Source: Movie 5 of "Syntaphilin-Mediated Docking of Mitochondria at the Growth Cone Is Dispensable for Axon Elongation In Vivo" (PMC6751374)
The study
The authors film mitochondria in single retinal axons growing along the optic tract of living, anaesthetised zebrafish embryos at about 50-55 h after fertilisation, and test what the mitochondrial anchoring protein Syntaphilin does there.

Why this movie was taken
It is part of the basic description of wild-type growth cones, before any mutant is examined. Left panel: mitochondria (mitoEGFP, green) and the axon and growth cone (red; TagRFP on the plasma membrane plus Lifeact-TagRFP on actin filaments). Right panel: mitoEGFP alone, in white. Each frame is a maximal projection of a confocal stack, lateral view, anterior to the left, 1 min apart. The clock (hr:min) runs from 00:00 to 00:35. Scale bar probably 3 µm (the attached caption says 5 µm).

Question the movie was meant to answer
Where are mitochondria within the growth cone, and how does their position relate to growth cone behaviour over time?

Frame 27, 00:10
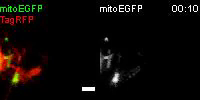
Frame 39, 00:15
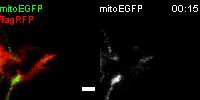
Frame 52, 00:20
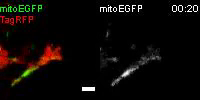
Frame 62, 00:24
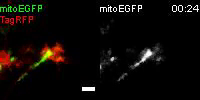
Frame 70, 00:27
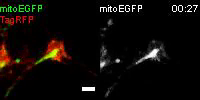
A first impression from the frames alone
Main mitochondria lag the protrusion, then catch up in a burst while the edge slows. Seen: the long process extends mostly at 00:13-00:14 while the cluster stays at its base. The process thickens and its proximal part narrows. Only at 00:20-00:24 does the mitochondrial rod stretch, travel about two scale bars and enter the palm, while the edge gains little. Inference: bulk mitochondrial entry may wait for microtubules to invade the process, so it would mark consolidation rather than power protrusion. The one-cycle delay of about six minutes is clear, but the gate is not imaged.

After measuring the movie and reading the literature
Mitochondria catch up after growth cone extends
In a living zebrafish retinal axon the growing tip leaps ahead first, and its main clump of mitochondria stays behind for about six minutes before moving into the new tip as the leading edge slows; the source paper already reports this from what appears to be the same movie.

What cannot be shown comes first. There is no microtubule label, so a microtubule gate is untested, and the available test for a set delay, velocity cross-correlation, did not exceed chance.

What is seen is one clear event. The tip of this retinal axon advances first and its mitochondria follow. From 00:13 to 00:14 the edge jumps 3.4 µm while the cluster moves slightly back. Over five more minutes the edge gains 2.8 µm and the cluster 1.6. Then, from 00:19 to 00:25, the cluster travels 8.5 µm and the edge 0.9. The gap doubles to about 9 µm, then falls below 2. The half-rise times differ by 6.5-7 minutes. A kymograph shows this without a threshold; drift cannot change the distance between two parts of one cell.

Two details refine the account. The cluster's rear moves with its front. And once mitochondrial pixels are masked out, the old base loses its membrane and actin label by 00:17-00:19, before the mitochondria leave. This corrects my earlier reading that both cleared together, and weakens the idea that a collapsing base squeezes the cluster forward. The neck itself did not narrow steadily beforehand.

How general is it? Among 15 edge steps in five scored movies, this one included, a burst followed with the edge nearly still in 4, one each in four movies and none in the pausing cone. Half catch-up came within 13 minutes in 8 of 15, at lags of 2 to 13 minutes. In 7 of 15 it came much later or not at all, sometimes because the edge fell back, sometimes with the edge gain held. So the order is common but neither obligatory nor fixed in time.

The paper already has the finding. Figure 3 appears to be this recording, with arrows on the lagging and then the arriving cluster. The text says extension is not accompanied by mitochondrial advance and that mitochondria reposition near the edge when the cone rounds up, often as it begins to pause. Figure 2E measures the distance across cones and Figure 8 shows the same without Syntaphilin. Not found there is a delay in minutes.

The cycle of protrusion, engorgement and consolidation is an established model, named in a fly study where mitochondria behind the cone keep moving while it pauses. Docked mitochondria follow bulk microtubule movement in culture; the burst here, about 84 µm per hour, is faster than those averages, so motors may contribute. The observation is sound; its novelty is low.

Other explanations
1. Microtubule gate (the reader's idea): entry starts only when microtubules invade. Compatible with the delay and with mitochondria leaving after the base has emptied; not imaged. The authors read dim green already in the process as pioneering clusters, which argues against a complete block, and lags range widely. About 0.35, overlapping the best account.
2. Pull or squeeze: collapse of the old base pushes the cluster. Weakened by my re-measurement: the base had mostly collapsed by 17-19 min while the cluster sat still. Late neck narrowing accompanies the burst, cause unknown. About 0.1.
3. Release from Syntaphilin docking. Fig 8 shows the same lag then arrival in a double mutant, so Syntaphilin is not needed. About 0.05.
4. Drift, saturation or projection artefact. Excluded for position.
5. New arrivals from the shaft instead of the old cluster moving. Mostly excluded: rear and front move continuously and the base empties of mitochondria. The later brightness rise may include arrivals.

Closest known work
PMC6751374 (source, opened): same movie, same lag and catch-up. Left over: a lag in minutes for one event, and the base emptying before the mitochondria leave.
PMC3823856 (opened in passages): in fly embryo aCC axons docked mitochondria in the cone average the cone's rate (20 µm/h) and those behind it continue moving when the cone briefly pauses; names the Protrusion, Engorgement, Consolidation model. Same: mitochondria move while the edge pauses. Different: fly cone mitochondria advanced simultaneously with the cone.
PMC5544698 (opened in passages): chick and Aplysia neurites; docked mitochondria track bulk microtubule motion (r2 83%). Different: culture, average rates, no delayed burst.

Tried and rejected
Fixed six-minute lag by cross-correlation: not significant here, not above the shift null elsewhere, not computable in s06. My own first claim that base membrane and mitochondria clear together: rejected after masking out mitochondrial pixels. A universal catch-up: rejected, 7 of 15 steps against. Tracking in s10: unreliable. High red thresholds for the edge: the thin neck split the component, so the lowest was used. Brightness-based claims: saturation. Drift as a cause: excluded.

